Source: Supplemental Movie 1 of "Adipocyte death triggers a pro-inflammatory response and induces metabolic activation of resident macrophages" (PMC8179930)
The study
The authors keep small pieces (<1 mm³) of living epididymal white adipose tissue from mice in culture and film them by confocal microscopy for days, to learn how adipose tissue macrophages deal with the remains of adipocytes.

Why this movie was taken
It is one of three movies of macrophages meeting lipid droplets, which probably come from ruptured adipocytes and differ in size. The explant is from a MacGreen (Csf1r-eGFP reporter) mouse fed a high-fat diet; no laser injury was made. Macrophages are shown in red (the reporter is GFP, so the colours are reassigned) and neutral lipid, stained with BODIPY 558/568 C12, in green. Single panel. The printed clock runs from 0 to 3525 min over 236 frames, which works out at about 15 min per frame. The scale bar is probably 25 µm, as in the matching figure; the movie itself does not state it.

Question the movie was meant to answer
How do the macrophages behave around a lipid droplet, and what happens to the droplet over time?

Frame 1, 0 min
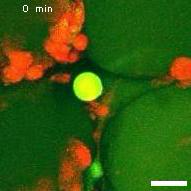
Adipocytes in this fat explant store triglyceride in one huge droplet each, and their tightly packed, dimly BODIPY-stained bodies fill most of the field, leaving narrow seams of interstitium where they meet. Resident and recruited macrophages live in those seams. A living adipocyte releases its fat as fatty acids through regulated lipolysis, but a ruptured one spills neutral lipid that must be cleared. In obese fat, macrophages are known to gather around dead adipocytes as crown-like structures, take up the lipid and become foam cells. Whole adipocytes far exceed the roughly 25 µm ceiling given for macrophage phagocytosis (PMC12848297). The movie tests how macrophages handle a free droplet wider than themselves but probably just under that ceiling.

At the start, such a droplet, roughly 20 µm across if the bar is 25 µm, sits at a junction between adipocytes. Its smooth, round outline fits lipid held by surface tension and not yet deformed. Csf1r-reporter macrophages are clustered nearby, as expected on a high-fat diet, and one small cell or process lies against or just beside the droplet, yet no continuous macrophage rim encloses it. The droplet's signal in the macrophage channel is probably bleed-through, so it does not show uptake. A smaller lipid body lies beside another macrophage, possibly other debris or lipid already inside a cell.

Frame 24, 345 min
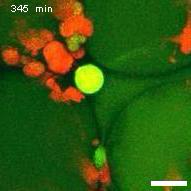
Macrophages are exploring the droplet and touching it, but none has begun to engulf it. A Csf1r-reporter cell from the seam below stretches up and reaches the droplet by about 135 min. It keeps a thin process against the lower edge until about 300 min, then by 345 min has shifted round to the side facing the macrophage cluster, keeping at most a narrow contact. This looks like amoeboid probing, perhaps drawn by lipid or debris signals, although chance patrolling along the seams would look similar. A large macrophage from the cluster also comes against the droplet at about 270–300 min and then draws back, while the cell across the junction extends processes and moves away, so recruitment is not uniform.

The droplet keeps its round outline and 20 µm width, so contact has not yet removed measurable lipid. Macrophages also crowd the smaller lipid body. Within the cluster, a granular, weakly BODIPY-positive body becomes clearer, possibly a lipid-laden cell or debris.

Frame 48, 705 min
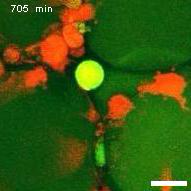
Macrophages keep sampling the droplet and letting go, so contact alone is still not enough to start engulfment. The probing cell lies along the droplet's lower margin at 405 min, then pulls back toward the cluster. By 525–585 min reporter-positive cells spread and ruffle from the cluster toward the droplet's near side, but they have retracted by 705 min. Only a faint, thin process seems to reach its lower edge by then.

The earlier impression of a cell leaving across the junction needs revising: a macrophage on that side, probably the same one, travels back along the seam, elongating around 585 min and rounding up roughly 10 µm short of the droplet. A second follows it by 705 min. This fits attraction to the lipid, but also patrolling along interstitial paths.

The droplet stays round and about 20 µm wide, so no lipid loss is measurable. Macrophages have mostly moved off the smaller lipid body, which persists, suggesting these visits are transient inspections.

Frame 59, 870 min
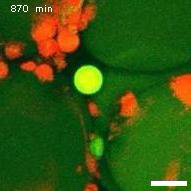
The macrophages still touch or pass the droplet without committing to it, and their traffic now looks more like patrolling along the seams than steady recruitment. A large macrophage in the cluster pushes a broad protrusion toward the droplet from about 735 min, narrows to a pointed front by 840 min, then withdraws into the rounded cluster by 870 min. A neighbour below it points a process that touches the droplet's near edge at 825 min, lets go, and by 840 min has stretched past the droplet toward the smaller lipid body as a chain of beads. It shortens at 855 min, and by 870 min a rounded body, probably the same cell drawn in, sits below the cluster again. This looks like a brief exploratory stretch rather than migration. The thin process and reporter-positive material beside the smaller lipid body at 870 min may belong to another macrophage, since similar material was already there.

The process touching the droplet's lower edge is lost by about 780 min, and both macrophages across the junction shift away, weakening the case for a strong attractant. The droplet stays round and about 20 µm wide, so no lipid loss is measurable. The smaller body becomes shorter and rounder, perhaps because passing cells push or turn it; this does not show uptake.

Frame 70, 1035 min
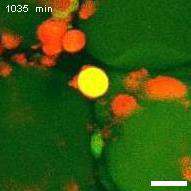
A macrophage has now committed to the droplet and appears to be wrapping it. A Csf1r-reporter cell below the cluster elongates from about 900 min, sends a process along the droplet's near side by 960 min, and streams to its lower flank by 975–1005 min. By 1035 min its separate body is gone from there. Reporter signal instead caps the cluster-facing side, traces a thin rim around much of the edge, and rises across the droplet itself. Steady bleed-through would not explain that sudden rise, so the cell has probably spread thinly over the lipid by actin-driven phagocytic spreading. One optical plane cannot show whether the cup is closed.

Hours of sampling thus gave way to wrapping within about 30 minutes, so the earlier patrolling-only reading needs revising. The droplet shifts a few micrometres away from the cluster, perhaps pushed or pulled, but stays round and about 20 µm wide: it is being enclosed, not yet visibly digested. Across the junction, a large macrophage moves in along the seam, although shared attraction remains a guess. The smaller lipid body persists.

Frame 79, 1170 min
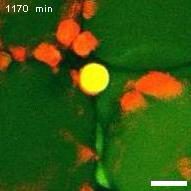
The macrophage that committed to the droplet keeps its hold for over two hours, so this is no longer transient sampling. Its cell body bulges on the cluster-facing side at 1050–1080 min, then shrinks to a small, ruffling cap, while a thin reporter-positive rim persists along the lower edge. The cell may be spreading its cytoplasm thinly over the lipid, or its body may have shifted out of plane. The far side lacks a clear rim, so complete enclosure remains unproven. The droplet stays round and about 20 µm wide, with no measurable lipid loss.

The other macrophages do not join in. One peels off the cluster by 1050 min but stays in the seam, and the large cell across the junction returns only to press against its neighbour, about 10 µm or more from the droplet.

The smaller lipid body stretches along the seam as a branched macrophage contacts it from 1110 min, and a second lipid-positive piece appears below by 1170 min. This could be fragmentation or lipid entering the plane.

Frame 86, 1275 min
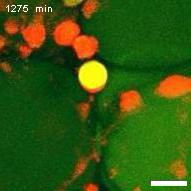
The droplet stays partly enclosed, but the macrophage material on its cluster-facing side proves mobile. That cap slides to the lower edge by 1185 min and stretches down the seam at 1200 min. By 1230 min an elongated reporter-positive body sits below the droplet, probably the same material, while a thin rim remains along the droplet's lower margin. The earlier reading of one cell keeping its hold therefore needs loosening: the cap may have been a second visitor that left, or one macrophage may have moved its body while keeping a sheet on the lipid. A small process between body and rim at 1275 min leaves both possible. The droplet shifts about 2 µm toward the cluster and stays round. Its width dips to about 19.5 µm, too small a change by itself to call digestion.

The paired macrophages across the junction part, press together at 1260 min and part again, without approaching the lipid. The smaller lipid body thins and is lost by 1275 min as macrophage processes cross the seam. Uptake is possible, but its lower piece faded and faintly returned, so movement out of plane is equally plausible.

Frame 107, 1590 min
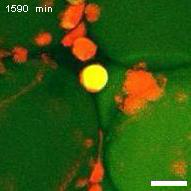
The attached macrophage now begins to remove lipid: the droplet narrows steadily from about 19.5 to 17.5 µm, a loss of about a quarter of its volume if it is a sphere. The fall is even from frame to frame for five hours, and the neighbouring adipocytes stay in view unchanged, so a focus change is an unlikely explanation. The droplet keeps a thin macrophage rim even though the elongated cell below it leaves, so the rim probably belongs to a different macrophage that stays attached. The departing body still reaches toward the droplet at 1320 min, has drawn away by 1380 min and is about 20 µm down the seam by 1440 min. This favours the earlier idea that it was a visitor. The rim then thickens on the lower, cluster-facing flank by 1590 min.

Across the junction, the paired macrophages meet by 1440 min and become one broad, ruffled mass by 1485 min, within about 10 µm of the droplet. Tight overlap is as likely as fusion, and membrane ruffling suggests active sampling. From below, another macrophage extends a long process up the seam, still about 25 µm short.

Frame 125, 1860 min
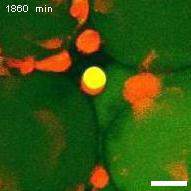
The macrophage holding the droplet now appears to be consuming it: the bright lipid has shrunk from about 18 to 16 µm across, while reporter-positive cytoplasm has thickened into a crescent about 4 µm deep along its lower side. Lipid plus crescent still span roughly 20 µm, as if the cell body were filling space the lipid gives up. For a sphere, this would mean losing about 30% of its volume in 4.5 hours. The shrinkage extends the trend to 1590 min and makes that loss more convincing, although a focus shift or droplet movement within the cell could still contribute. Lysosomal hydrolysis is a likely route, but is not shown here.

The other macrophages remain passers-by. One beside the cluster's rounded cell reaches a neighbour with a long process by 1725 min, then moves away along the seam. Thin material briefly bridges the gap between the droplet's lower edge and the broad mass across the junction at 1725 min, and a process from below nears the droplet at 1815 min; neither persists. The mass then rounds up as one body, leaving fusion or overlap unresolved.

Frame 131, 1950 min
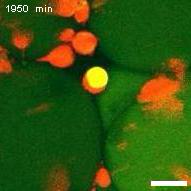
The macrophage holding the droplet keeps removing lipid alone and without a pause. The bright lipid stays round and narrows evenly from about 15.5 to just under 15 µm in these 90 minutes, roughly an eighth of its volume if spherical, while the reporter-positive crescent persists along its lower, cluster-facing side. The rate, about 0.4 µm of diameter per hour, matches the preceding hours. That steadiness would fit digestion working at the droplet's surface, since only there can lipases reach the fat.

The neighbours tighten their own contacts instead. The elongated cluster macrophage shortens into a teardrop and presses against the rounded cell by 1935 min, trailing a thin tail; it stays several micrometres from the droplet. Its partner detaches, touches the tail again at 1905–1920 min, then moves away and dims, probably leaving the plane.

Across the junction, the broad mass ruffles toward the droplet at 1890–1905 min and extends lacy processes at 1935 min, but by 1950 min its body has drawn back from about 12 to 20 µm away. This again looks like sampling without recruitment.

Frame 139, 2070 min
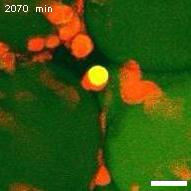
The macrophage on the droplet goes on removing lipid: the bright lipid narrows from about 15 to 14 µm across, close to a fifth of its volume if spherical and at an unchanged rate. Reporter-positive cytoplasm now bulges on the lower, cluster-facing side, consistent with a cell body filling vacated space.

Other macrophages probe more actively. The broad mass across the junction stretches away at 2025 min, then returns as a lobed body about 8 µm from the lipid, with faint, lacy material between them at 2055 min. The cell below sends a thin process up the seam from 2025 min; beaded, interrupted material nears the droplet by 2070 min. Neither visibly joins the uptake.

The teardrop macrophage extends its tail to a neighbour at 1965 min, retracts, forks at 2025 min and apparently slips from the cluster by 2055 min, as other macrophages press against the rounded cell. This turnover suggests loose, remodelling contacts.

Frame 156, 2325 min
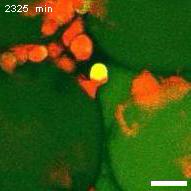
The droplet keeps shrinking, and a second macrophage now joins the one holding it. The bright lipid narrows from about 14 to 12 µm, roughly a third of its volume if spherical, extending the earlier loss; part of the drop may be cytoplasm covering its flattened lower side.

The beaded material in the seam was probably a separate macrophage, not the lower cell's process: it thickens into its own body by 2160 min, crawls up the seam, and touches the attached cell at 2235 min. By 2280 min only one wedge-shaped body is distinguishable, and at 2325 min it cups the lipid with pointed extensions. Overlap, fusion or handover could all produce this; the newcomer's part in digestion is not shown.

Across the junction, the broad mass separates into at least two bodies, favouring overlap over fusion, and ends about 17 µm away. In the cluster, a rounded macrophage with faint BODIPY signal, possibly lipid-laden, moves off along the seam, so lipid loading need not immobilise these cells.

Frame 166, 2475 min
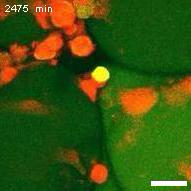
The macrophage on the droplet stays attached and removes a little more lipid: the bright lipid narrows from about 12 to 11 µm, roughly a fifth of its volume, with almost all of the change by 2400 min and none measurable afterwards. The droplet also looks rounder as its flattened lower side fills out. Cytoplasm that had covered that edge may have drawn back, which would hide continuing loss.

Other macrophages now contact the attached cell rather than the lipid itself. One leaves the cluster, extends a thin process toward it by 2400 min and lies against it by 2445 min. By 2475 min its separate body is gone, leaving only a dim lobe beside the wedge-shaped cell, so overlap, fusion or departure from the plane are all possible. Across the junction, the large macrophage repeatedly ruffles closer. Thin material nearly bridges the two cells at 2445 min, then fades, leaving its body about 12 µm from the droplet.

In the cluster, a cell with a BODIPY-positive rim appears to merge with or overlap a smaller neighbour, while another macrophage rounds up far down the seam.

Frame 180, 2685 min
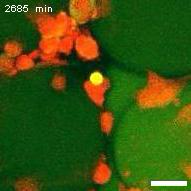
The attached macrophage keeps removing lipid: the droplet narrows progressively from about 11 to 9 µm, close to half its volume if it is still spherical. The cell's wedge-shaped body moves beneath the droplet and cups it with short arms on either side. Lysosomal breakdown remains a likely route; cytoplasm covering the lower edge could exaggerate the loss.

Neighbours still visit without visibly taking over. A cluster macrophage sends a process along the adipocyte margin, reaching the attached cell and droplet edge by 2610 min, then withdraws. The large cell across the junction points toward the wedge at 2505 min and at 2625 min throws a broad arm to the droplet's far edge, its closest contact so far, but has withdrawn the arm by 2640 min and ends about 20 µm from the lipid. Material appears along the wedge's lower flank at 2505 min, slides down the seam by 2565 min and is a separate macrophage just below it by 2580 min. It could be either of the cells that earlier merged from view against the wedge, which favours overlap over fusion for one of them.

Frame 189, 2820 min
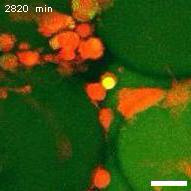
The macrophage holding the droplet rearranges around it rather than shrinking it: the bright lipid stays about 9 µm across but shifts roughly 9 µm away from the cluster. The wedge-shaped body moves from beneath the lipid to its flank, keeping only a narrow contact, while a dim reporter-positive cap appears on the opposite, upper side by 2760 min and persists. The lipid may therefore sit in a thin cytoplasmic shell displaced from the main cell body, or be passing to a second macrophage. This weakens the simple reading that the wedge alone is digesting it.

The large macrophage across the junction makes its most sustained approach. It advances by 2700 min, sends material beneath the droplet at 2730 min, and stays within about 3 µm at 2820 min, with another cell behind it; uptake by either is not shown.

In the cluster, a macrophage displays a BODIPY-positive inclusion at its margin from 2760 min, possibly ingested lipid.

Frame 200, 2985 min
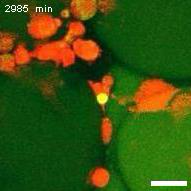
The macrophage on the droplet seems to be shuttling its lipid rather than handing it off. The bright lipid glides about 10 µm down the seam, from the flank of the wedge-shaped body to its lower tip. The upper reporter-positive cap rounds into a lobe by 2910 min and stays behind, and by 2985 min wedge and lobe form a V with the lipid at its apex. Complete transfer to the cap now looks unlikely, though the V could be one remodelling cell or two sharing the lipid. The droplet narrows only from about 9 to 8 µm, barely beyond measurement error.

The large macrophage across the junction draws back to about 19 µm, leaving lacy material in the gap, so its sustained approach did not become uptake. The cell below elongates and moves down the seam, with a thin strand still reaching toward the droplet.

In the cluster, the macrophage with the BODIPY-positive inclusion resolves into two bodies by 2910 min, favouring overlap over fusion. The lipid-rich one then narrows into a bridge between neighbours.

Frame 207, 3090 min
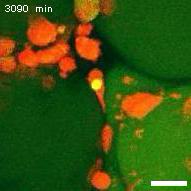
The macrophage now carries the lipid as cargo, which makes internalised lipid more likely than a droplet held only from outside. The droplet reverses direction and moves about 16 µm up the seam toward the cluster by 3030 min, always against reporter-positive cytoplasm. The V collapses into a compact body that swings to the droplet's other side. By 3090 min it has become one teardrop cell, with lipid in its rounded end and a tail down the seam, favouring one remodelling macrophage over two sharing, although tight overlap remains possible. The lipid is about 7 µm across but fluctuates by about 1 µm between frames, so further digestion is not measurable.

Across the junction, the large macrophage reaches toward the seam at 3030 min, then stays about 13 µm from the lipid, amid scattered reporter-positive patches that are probably thin processes crossing the plane. In the cluster, the BODIPY-positive bridge disappears by 3015 min and a small macrophage rounds away from its neighbours; none reaches the cargo-bearing cell.

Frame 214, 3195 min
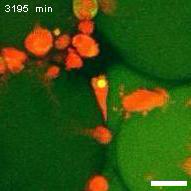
The cargo-bearing macrophage reorganises around its lipid, which further supports internalisation. The droplet first lies at the tail end of the rounded body, with most cytoplasm on the cluster side. From 3150 min the broad upper end surrounds it, and by 3195 min it sits near the blunt upper edge, with the cytoplasm now below it and tapering into a long tail down the seam. The lipid itself shifts only a few micrometres, so the cell body probably streamed past its bulky cargo while repolarising. The lipid looks about 6 µm wide, against 7 µm before; slow digestion could explain this, but the change equals earlier fluctuation.

The cell below rounds up by 3150 min, a few micrometres from the tail tip, and sends a faint process across the adipocyte. Lacy material from the large macrophage across the junction nears the cargo cell at 3120–3150 min, then withdraws. In the cluster, the elongated pair moves away, while the small BODIPY-positive body beside the rounded cell persists without visible uptake.

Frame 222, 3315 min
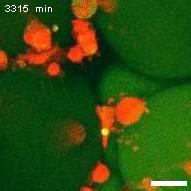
The cargo-bearing macrophage crawls down the seam and takes its lipid with it, strong evidence that the lipid is held inside or tightly gripped. The droplet travels about 33 µm while the surrounding adipocytes stay put, mostly steadily until 3270 min, with a brief reversal at 3285–3300 min. The process I called a tail points the way the cell goes, extending further by 3240 min, so it was probably a leading protrusion exploring the seam. The lipid passes from the blunt rear to the front of the body by 3255–3270 min and sits at the base of the leading process at 3315 min, probably carried by cytoplasmic flow. It is now about 5 µm wide against 6 µm: this extends the slow decline, but the step alone is within error.

The large macrophage across the junction shifts toward the seam and, by 3300 min, presses against the cargo cell's body. The lipid stays in the cargo cell, so no handover is visible. The cell below leaves the seam across the adipocyte face and dims, probably moving out of plane, while another advances from further down. The small BODIPY-positive body in the cluster persists.

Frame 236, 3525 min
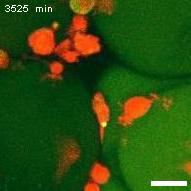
The cargo-bearing macrophage keeps its lipid through close contact with a neighbour, so handover again does not happen. It draws in its leading process and rounds up by 3345 min, pressed against the large macrophage with the lipid close to their interface. The two stay joined at 3390 min and are apart by 3420 min, and the droplet stays with its original holder. The cell then re-extends down the seam, rounds into lobes at 3495 min and ends spindle-shaped, moving the lipid only a few micrometres: sampling in place rather than sustained travel.

The droplet ends about 4 µm wide, against 20 µm at the start, so about 99% of its apparent volume is gone if it is a sphere cut near its middle. Slow intracellular lipolysis after enclosure best fits this long decline, though no enzyme is imaged.

In the cluster, the elongated macrophage shortens and moves between the rounded cells, while the small BODIPY-positive body still persists uncleared.

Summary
Macrophages in obese fat clear lipid that escapes from adipocytes, probably after rupture. Here a free droplet about 20 µm wide (if the bar is 25 µm) sat between adipocytes. For roughly 16 h, Csf1r-reporter macrophages patrolled the seams, touched it and withdrew, while its size held. Between 960 and 1035 min contact became commitment: a macrophage moved onto its flank, its separate body vanished between 1020 and 1035 min, and reporter signal formed a thin rim and rose over the lipid, probably as that cell spread around it. A loosely associated cell left by 1440 min, but the rim stayed. From about 1200 min the lipid narrowed steadily, to about 14 µm at 2070 min, 9 µm at 2685–2820 min and 4 µm at 3525 min, while reporter-positive cytoplasm became a crescent, then a compact body. From 2985 min the droplet moved with one cell as cargo, including about 33 µm down the seam at 3195–3315 min. Neighbours repeatedly touched the holder or the lipid, but none visibly took it. Slow digestion after enclosure best fits this sequence.

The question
The movie answers this partly: clearly for behaviour and shrinkage, less so for mechanism. Macrophages inspect the droplet, one eventually wraps and holds it, and the lipid shrinks until that cell carries a small remnant. Wrapping is seen at 960–1035 min, the rim at 1170 min, the crescent with smaller lipid at 2070 min, cargo transport at 2985–3315 min and the remnant at 3525 min. Apparent volume falls by about 99% if the droplet is a sphere cut near its middle. Dye fading does not explain this, because the droplet's edge moves inward while the adipocytes' BODIPY signal stays nearly constant. A single plane cannot prove complete enclosure, unbroken identity of the holder or sole responsibility, especially around 2235–2985 min when bodies overlapped. Lipases and lysosomes are not imaged. Before enclosure is complete, lysosomal enzymes could also be released onto the held surface, as macrophages do at dead adipocytes too large to engulf (PMC4878183).

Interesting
1. Droplet diameter is flat for the first 1000 min, then falls almost linearly from about 1200 min, near 0.44 µm per hour; a straight line in diameter fits far better than one in area or volume. Constant radial loss suggests lipolysis limited by droplet surface. Moderate confidence, from one droplet in one plane; test with z-stacks, droplets of different sizes, and inhibitors of lysosomal acid lipase or cytosolic lipases.

2. About 4 pL of lipid disappears, yet the holder neither swells nor visibly fills with small BODIPY-positive droplets. It may oxidise or export the fatty acids, perhaps to adipocytes. Low to moderate confidence, because small droplets or dispersed dye could escape detection; test with isotope-labelled triglyceride and blocked fatty-acid oxidation or efflux.

3. Commitment takes about 16 h despite repeated contact, although the droplet is below the roughly 25 µm limit given for macrophage phagocytosis (PMC12848297). The wrapping itself takes under an hour, and later contacts produce no visible handover. Uptake may need a surface cue or a primed macrophage, after which enclosure hides the lipid from others. Low confidence from one droplet; test by adding bare or opsonised droplets, blocking candidate receptors, and tracking individually labelled macrophages.

